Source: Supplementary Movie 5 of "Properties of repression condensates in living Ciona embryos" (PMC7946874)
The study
The authors electroporate fertilised eggs of the sea squirt Ciona with plasmids encoding fluorescently tagged proteins, expressed in the ectoderm from the Sox1/2/3 enhancer from about the 110-cell stage. They film how the DNA-binding repressor Hes.a is distributed in the nucleus and how it behaves over time, comparing normal and mutant forms.

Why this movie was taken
It is the photobleaching (FRAP) test of normal, wild-type Hes.a fused to the fluorescent protein mNeongreen (Hes.a::mNg). A single panel shows a Ciona nucleus as a maximum intensity confocal projection. Colour is a look-up table for Hes.a::mNg fluorescence intensity, not separate markers; bright spots of Hes.a signal are called puncta in the paper. The white rectangle marks the region that was photobleached. The printed clock runs from -2 s to 64 s, with zero presumably at the bleach (not stated); 170 frames, so roughly 0.4 s apart on average. Scale bar 2 µm.

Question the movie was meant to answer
After bleaching, what happens to Hes.a fluorescence inside the rectangle over about a minute, compared with the rest of the nucleus?

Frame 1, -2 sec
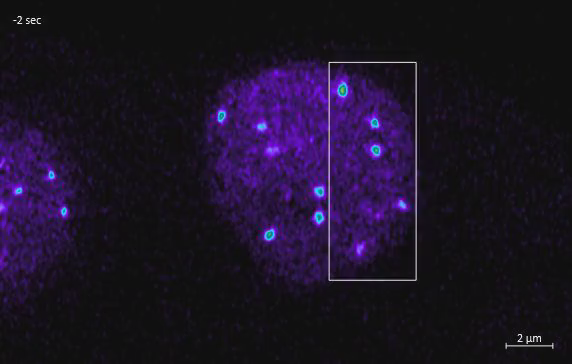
Hes.a is a Hes-family repressor, and in this ectodermal nucleus it occupies two pools: a dilute one spread through the nucleoplasm and a concentrated one in puncta. Hes proteins in other animals bind DNA as bHLH dimers and recruit Groucho-type corepressors through a C-terminal motif to silence target genes. The puncta could therefore be Hes.a gathered at target loci, protein-rich assemblies that hold it by weak multivalent contacts, or both; this frame cannot separate these.

Before the bleach, about ten distinct puncta, most roughly half a micrometre across and so near the resolution limit, stand out from the dimmer nucleoplasm of a nucleus about 9 µm wide. The cytoplasm is almost dark, so Hes.a::mNg is efficiently retained in the nucleus. A neighbouring nucleus also has puncta, so this organisation is not peculiar to one cell.

The bleach will destroy mNeongreen fluorescence on one side of the nucleus, where three bright puncta and at least two fainter ones lie, without necessarily removing the protein. Any signal that returns within a minute must come mainly from unbleached Hes.a moving in, since new synthesis and fluorophore maturation are probably too slow. Puncta that refill would be exchanging molecules with the nucleoplasm; puncta that stay dark would be holding theirs. The unbleached side serves as both reservoir and reference.

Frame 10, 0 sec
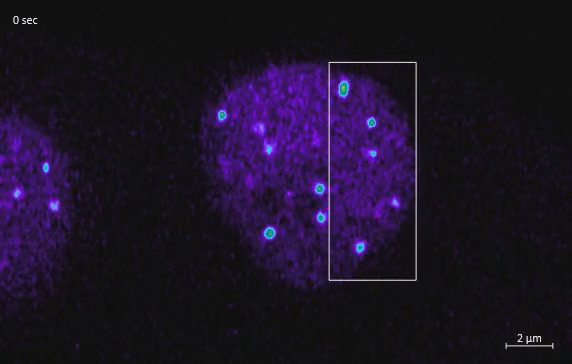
The Hes.a puncta persist in steady state, and the bleach has not yet taken effect: at clock zero, puncta and nucleoplasm inside the rectangle still fluoresce much as before. Each of the roughly ten puncta can be followed throughout, keeping its place among its neighbours with shifts of only a few tenths of a micrometre. Such confined jitter would suit assemblies tethered to chromatin, but large bodies caged by crowded nucleoplasm, plus slight nuclear movement, could look the same.

Individual puncta brighten and dim, including the lowest one in the rectangle, which sharpens from a faint smudge. Because others fluctuate between neighbouring frames and small depth shifts alter the signal, this is not good evidence that the punctum recruited Hes.a.

A stable punctum need not contain stationary molecules: balanced binding and release would leave its brightness unchanged. These seconds therefore give the baseline, and only the bleach can reveal the turnover hidden within it.

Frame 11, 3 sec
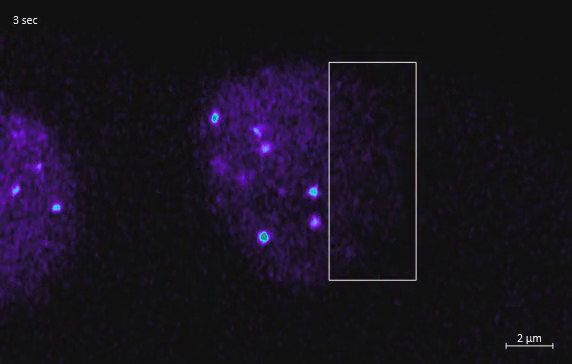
The bleach has now erased the fluorescent Hes.a on one side of the nucleus, during about 3 s that were not filmed. All five puncta inside the rectangle are lost from view, and the nucleoplasm there has fallen to a faint haze. The protein itself has probably stayed, as dark molecules still occupying the puncta and nucleoplasm. A very weak smudge near the former site of the lowest punctum could be residual or returning signal, but it is too close to noise to call recovery.

The unbleached half has dimmed too, while the neighbouring nucleus has not clearly done so. The rectangle held about 40% of this nucleus's displayed signal, yet about half has gone. Mobile Hes.a therefore probably crossed the border during the bleach and was caught there or came back dark, although stray bleaching light or a depth shift could contribute. The nucleoplasm fading gradually toward the rectangle fits this, as does the weakening of the lower punctum beside the border. This half is therefore a compromised reference, and the neighbouring nucleus is the better one for now. The surviving puncta keep their arrangement, drifting together about a quarter of a micrometre.

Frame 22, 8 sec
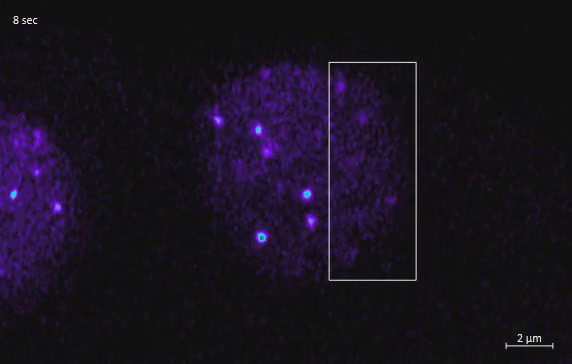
Nucleoplasmic Hes.a is mixing across the nucleus within seconds. Inside the rectangle the haze rises first near the border and then toward the far nuclear edge, reaching roughly 35–45% of its displayed starting level, while the unbleached nucleoplasm settles near half, so the two sides are close but not yet equal. The nucleus's total signal stays flat meanwhile, as expected if its surviving fluorescence is being shared rather than replaced, and the neighbouring nucleus stays brighter. Mixing probably began during the unfilmed bleach. Even so, needing several seconds to spread across about 3 µm is probably slower than free diffusion of a protein this size, which would suit brief, repeated binding to chromatin.

The bleached puncta lag behind. Weak spots recur in successive frames near the top of the rectangle and at its lower end, then at the upper and outer-edge sites, so the earlier smudge was probably real returning signal. Fluorescent Hes.a seems to be re-entering persistent sites, though new assemblies are not excluded. Most unbleached puncta remain bright despite the diluted nucleoplasm, suggesting that they exchange more slowly than the dilute pool mixes; their individual changes are within flicker.

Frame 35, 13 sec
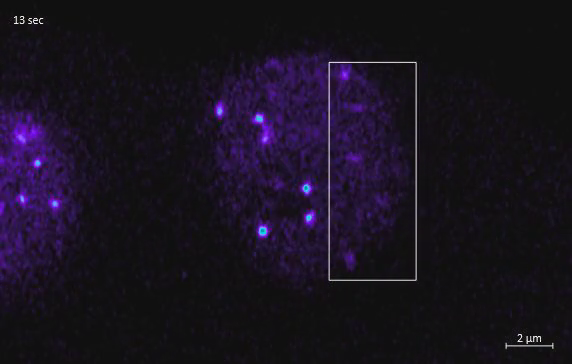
Hes.a puncta on the bleached side are regaining fluorescence, but slowly. The top spot gains most, nearly doubling between about 9 and 13 s to roughly a third of its starting brightness. A spot midway down the rectangle first stands out at about 9 s and then recurs through 13 s. The lowest is clearer by the end, while the one at the outer nuclear edge comes and goes, so gains other than the top one's remain near flicker. None yet matches the compact unbleached puncta.

Nucleoplasmic Hes.a already nearly matches across the two halves and changes little further, so fluorescent molecules now surround the bleached puncta. Their lag therefore probably reflects slow release of dark Hes.a from occupied sites more than slow delivery. Hes.a bound to DNA or held by multivalent contacts could both produce this. Unbleached puncta mostly stay bright, also consistent with slow exchange.

Puncta in both nuclei shift the same way by about 0.1–0.5 µm, suggesting tissue drift. The close pair in the unbleached half intermittently appears bridged but stays two spots, so this is not fusion.

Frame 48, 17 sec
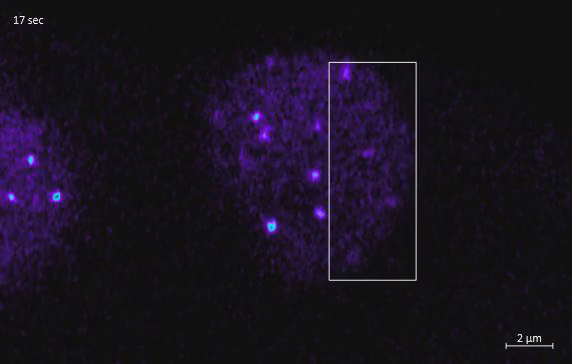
Hes.a puncta on the bleached side remain only partly refilled, while some on the unbleached side lose fluorescence. Inside the rectangle, the top punctum stays clearest, the middle and outer-edge spots recur faintly, and the lowest fades to a smudge, so overall recovery has barely advanced. The nucleoplasm still matches across the halves.

The two unbleached puncta beside the border dim from about 15 s, as expected if they swap fluorescent Hes.a for the dark molecules now mixed through the nucleoplasm. But the lowest unbleached punctum stays bright, so turnover may differ among sites, or the nucleus may be tilting. The punctum at the far edge fades within about a second and a spot appears near the border at 16 s; the unbleached neighbouring nucleus also loses its upper cluster while its other puncta brighten.

Lower and middle puncta shift 0.4–0.7 µm toward the rectangle while the upper pair hardly moves. This uneven motion suggests slight nuclear rotation or deformation, which could carry puncta through the imaged depth.

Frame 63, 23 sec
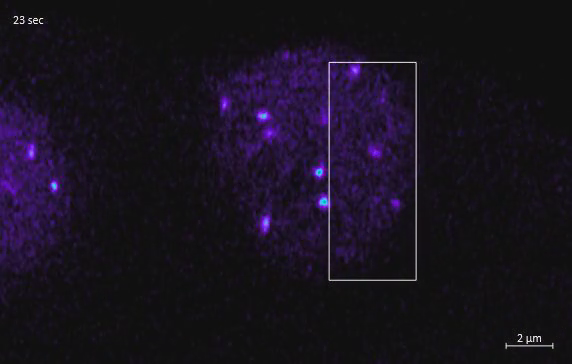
Hes.a puncta on the bleached side refill further, but not all together. The middle and outer-edge ones become clearly brighter between 17 and 23 s, each reaching about half of its own starting brightness; the outer-edge one was dim before the bleach, so less signal restores it. The top punctum holds at a little over a third of its start. A faint spot in the upper part of the rectangle shows at 19–22 s but is barely there at 23 s, and the lowest site fades into the haze. Persistent sites thus still appear to be exchanging dark Hes.a for fluorescent molecules slowly, while the nucleoplasm remains evenly mixed.

The two unbleached puncta beside the border brighten again from about 20 s, so their earlier dimming was not good evidence of exchange with dark molecules, and better focus could also help the middle and outer-edge gains. Meanwhile the lowest unbleached punctum dims and the far-edge one reappears. The border pair also closes from about 1.5 to 1.3 µm without merging. Opposite brightness changes with uneven motion suggest nuclear tilt or deformation carrying puncta through focus, although real fluctuations in Hes.a occupancy remain possible.

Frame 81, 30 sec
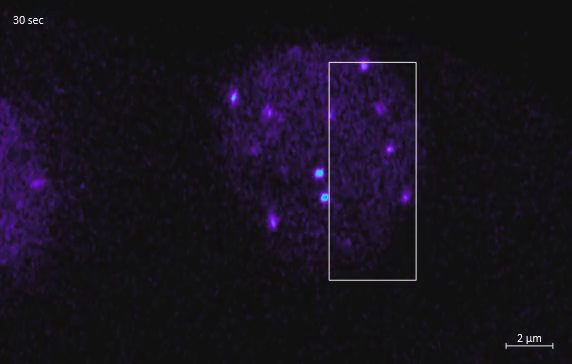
Hes.a puncta on the bleached side are now persistently visible, so their partial refilling looks real, though it is slow. Measured against its own pre-bleach brightness, the outer-edge punctum has regained about two thirds and appears level, the middle one about half and the top one a little over a third. The upper site returns as a faint spot by 30 s and the lowest is only an intermittent smudge. All remain much dimmer than the unbleached border pair. The nucleoplasm is still evenly mixed, so slow exchange of dark Hes.a within puncta probably still limits recovery. With roughly half the fluorescent pool gone, complete exchange should dim unbleached puncta to about half. The lowest and far-edge ones have fallen about that far, but the border pair has not, so it may exchange more slowly or simply lie in better focus.

A faint punctum from the unbleached half drifts to the rectangle's edge and is transport, not recovery. Most puncta shift 0.2–0.6 µm that way; the border pair barely moves sideways but closes to about 1 µm without merging. The neighbouring nucleus's puncta move oppositely and dim, as does the unbleached upper pair, so tissue drift alone no longer suffices: the nuclei probably also move or tilt independently, altering depth.

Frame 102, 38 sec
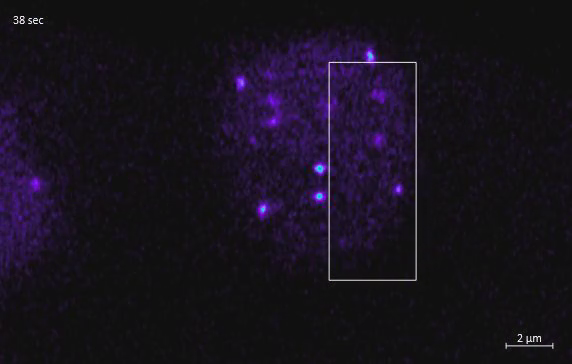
Hes.a puncta on the bleached side change little as a group, while single puncta flicker. The top punctum gains a brighter core from about 31 s and at 38 s rivals the dimmer unbleached puncta, though not the border pair. It was the brightest punctum before the bleach, however, and has regained only about two fifths of that, whereas the faint outer-edge punctum holds at about two thirds of its own start. Absolute brightness therefore does not rank how fast sites exchange. The upper site persists faintly at about a third, the middle one dims from about 37 s and the lowest stays a smudge. Binding-site number, Hes.a residence time and depth could all contribute to this spread; the unbleached puncta vary just as widely. The nucleoplasm remains evenly mixed. The top punctum has drifted just outside the rectangle, so a fixed-box average would understate its refilling.

Most puncta shift about 0.3–0.7 µm, upper ones opposite to lower ones sideways, suggesting nuclear rotation plus drift. The border pair approaches to about 0.8 µm at 33 s, then separates to 1.2 µm without merging, so its earlier closing was not a step toward fusion. In the upper unbleached half, one spot intermittently resolves into two, which is too variable to call splitting.

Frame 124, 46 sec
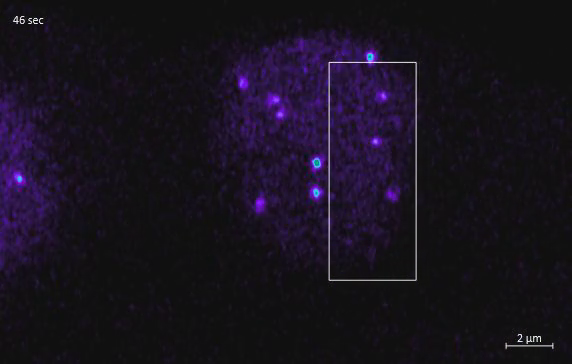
Hes.a continues to enter the bleached puncta, most visibly at the top one. This punctum keeps a bright core in most frames, dipping at 42 s and returning, and by 46 s it outshines several unbleached puncta. It has climbed to about half of its own starting brightness. Because only about half of this nucleus's fluorescent Hes.a survived, that is near the level expected if much of its dark protein had been replaced, although flicker and depth prevent a precise fraction.

The upper, middle and outer-edge puncta persist throughout and look dimmer, but the outer-edge one also started dim and still holds about two thirds of its original signal, so its faintness does not show slow exchange. The lowest site is not distinct. The upper and middle ones sharpen at 45–46 s, yet so do the border pair and the neighbouring nucleus's punctum, so better focus could explain much of this. With the nucleoplasm still evenly mixed, slow release of Hes.a remains the likely brake.

The border pair parts to about 1.5 µm, then returns to 1.3 µm. The upper unbleached spots now remain two throughout, probably separate, neighbouring assemblies that depth had blurred together rather than one that split.

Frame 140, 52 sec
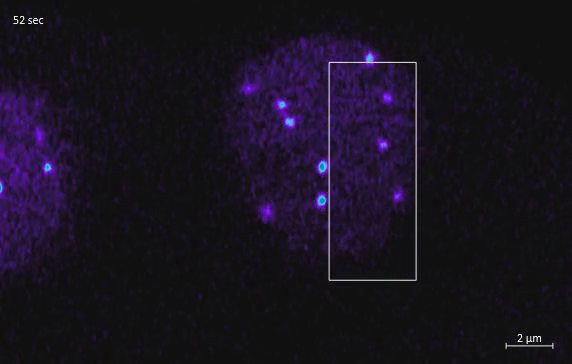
Hes.a puncta on the bleached side keep exchanging slowly, and four of the original five now persist as discrete spots. The upper one, the slowest of these four so far, gains steadily and reaches about half of its starting brightness. The middle one shows a brighter core at 47 and 51 s but loses it by 52 s, so its further refilling is possible but still near flicker. The outer-edge punctum is unchanged, close to two thirds of its modest start, the lowest site is not distinct, and the top punctum keeps its bright core without gaining. The nucleoplasm remains even across both halves, so release of dark Hes.a still seems limiting.

The top punctum's lead over unbleached puncta has narrowed: the upper unbleached pair brightens by 52 s to rival it, and the border pair brightens too, while the far-edge one peaks at 48 s and fades. Unbleached puncta have no bleached molecules of their own to recover from, so focus or fluctuation must contribute to these changes and perhaps to the upper punctum's gain.

The neighbouring nucleus advances about 1.2 µm, while most puncta here shift only 0.2–0.5 µm the same way and the top one barely moves. The cells are thus probably moving or deforming relative to each other. The border pair, at 1.2–1.4 µm, remains unmerged.

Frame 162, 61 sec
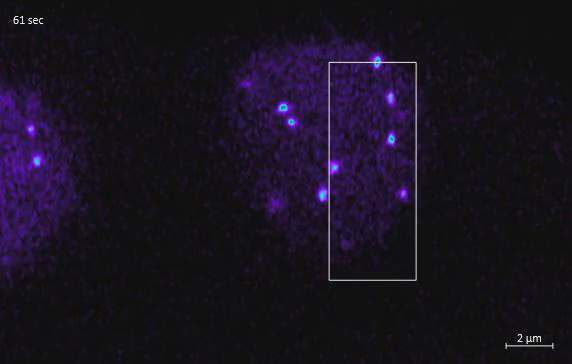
Hes.a exchange has now visibly refilled more of the bleached puncta. The middle one regains a bright core by 54 s and keeps it through 61 s, returning close to its pre-bleach brightness, so the gain I called near flicker now looks real. The upper one forms a core at 58–59 s, then softens but stays brighter than at 52 s. With the top punctum at about half of its original brightness and the outer-edge one holding about two thirds of its modest start, four sites have clearly exchanged much of their Hes.a, which weakens the case for strongly site-specific exchange. A faint spot recurs near the lowest site from 56 s.

The nucleoplasm is still evenly mixed, consistent with dark Hes.a slowly leaving persistent assemblies. However, the middle punctum's jump within about 2 s is abrupt for slow exchange and exceeds what a halved fluorescent pool should supply, so improved focus probably adds to it. The border pair and the lowest unbleached punctum dim by 61 s, which argues against uniform refocusing but not against tilt.

The upper border punctum moves about 0.5 µm into the rectangle, bringing in unbleached Hes.a by transport; a fixed-box average would overstate recovery. The pair remains unmerged.

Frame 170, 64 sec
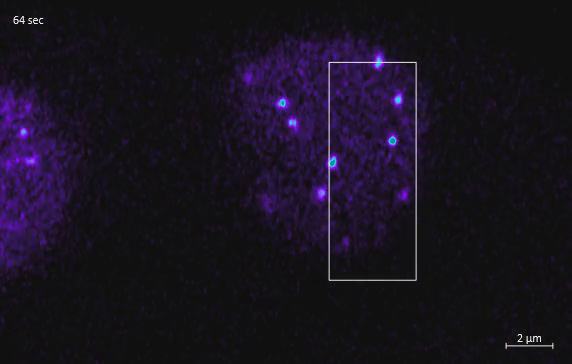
Hes.a puncta on the bleached side end the minute substantially refilled. The upper one now shows a bright core in most frames from about 61 s, so its gain looks real, and the middle one keeps its own. With the top punctum, these rival several unbleached puncta. The outer-edge one looks dim but was dim before the bleach and has regained about as large a share of its start as the upper one. The top one, once the brightest, has regained only about half. Only the lowest, now a faint spot, has clearly failed to return, and the lowest unbleached punctum has faded with it, so tilt could be hiding both.

Nucleoplasmic Hes.a mixed within about 10 s, whereas puncta took tens of seconds, so most sites probably release dark Hes.a slowly while keeping their identity. Because the bleach lowered the nucleus's fluorescent pool by about half, full return to the starting brightness is not expected, and the top punctum's half may already be near complete exchange. The border puncta swap brightness by 64 s, so flicker and depth still preclude an exact recovered fraction.

No puncta merge. Slow turnover fits DNA binding, multivalent assembly or both; the mutant forms could help separate these.

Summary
Hes.a, a DNA-binding repressor, occupies two exchanging pools in this ectodermal nucleus: a dilute nucleoplasmic pool and about ten puncta. Puncta largely keep their relative arrangement while the nucleus drifts and probably tilts, as expected for assemblies anchored to chromatin, though caging by crowded nucleoplasm could look similar. The bleach falls in an unfilmed gap of about 3 s. By 3 s five puncta and most nucleoplasmic signal on one side are gone, and the nucleus has lost about half of its displayed fluorescence. Its total then stays flat, so what follows is redistribution. By about 8–13 s mobile Hes.a has largely evened out the nucleoplasm. Bleached puncta lag: faint spots return from about 5–9 s and persist by 30 s. The outer-edge punctum regains about two thirds of its modest start by 25–30 s, the top one about half by 45 s, and the middle and upper ones catch up between 45 and 64 s. Only the lowest stays faint, as the lowest unbleached punctum also fades. Dark Hes.a probably leaves occupied sites slowly, and fluorescent Hes.a takes its place. No puncta visibly fuse.

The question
Hes.a fluorescence returns inside the rectangle in two phases. The nucleoplasm approaches the level of the unbleached half within about 10 s, at roughly half its original brightness. The puncta refill over tens of seconds: four of them together reach about a quarter of their displayed starting brightness at 10 s, under half at 30 s and about two thirds at 60 s. Elsewhere, the nucleoplasm dims as molecules mix, while unbleached puncta flicker, some fading and others not. By the end the two groups of puncta are similarly bright relative to their starts. The movie clearly shows that Hes.a is mobile and that puncta exchange it; compare −2, 3, 8, 30 and 64 s. It answers only partly how much and how fast: the colour scale is not calibrated, and focus changes, flicker, the top punctum leaving the rectangle and an unbleached one entering it prevent an exact recovered fraction. Alone it cannot separate DNA binding from multivalent assembly, which classical FRAP cannot do in general (PMC9758202). In the companion film of the DNA-binding mutant, bleached puncta are conspicuous again within about 3–6 s and near their plateau by about 10 s. If those nuclei are comparable, DNA binding probably slows exchange of the normal protein.

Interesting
1. Hes.a returns to spots matching the old arrangement, at least four clearly. The sites may outlast their individual molecules, perhaps because particular loci nucleate them. I am fairly confident of the persistence, but not of its cause. Labelling candidate target loci and bleaching DNA-binding mutants could test this.

2. Absolute brightness misleads about exchange. The outer-edge punctum always looks dim yet regains about two thirds of its start soonest; the top one looks brightest for much of the recovery but regains only about half, and the upper one starts late. Residence time or binding-site number might differ among loci. My confidence in real differences is low, because tilt and flicker could mimic them. Rapid volumetric FRAP of single tracked puncta, with single-molecule tracking, would help.

3. Two neighbouring puncta wander between about 1.1 µm apart before the bleach, 1.5 µm at 17 s and 0.8 µm at 33 s, then separate again without merging. Separate chromatin anchors could hold them apart, whereas untethered liquid droplets might fuse on contact. Confidence is high that they do not merge, but low on mechanism, since contact was never shown. In a companion film of an embryo treated with latrunculin A, which disrupts actin, two Hes.a puncta do merge, so an actin-dependent constraint is another possibility. Long three-dimensional tracking alongside labelled chromatin, with and without actin disruption, could test this.

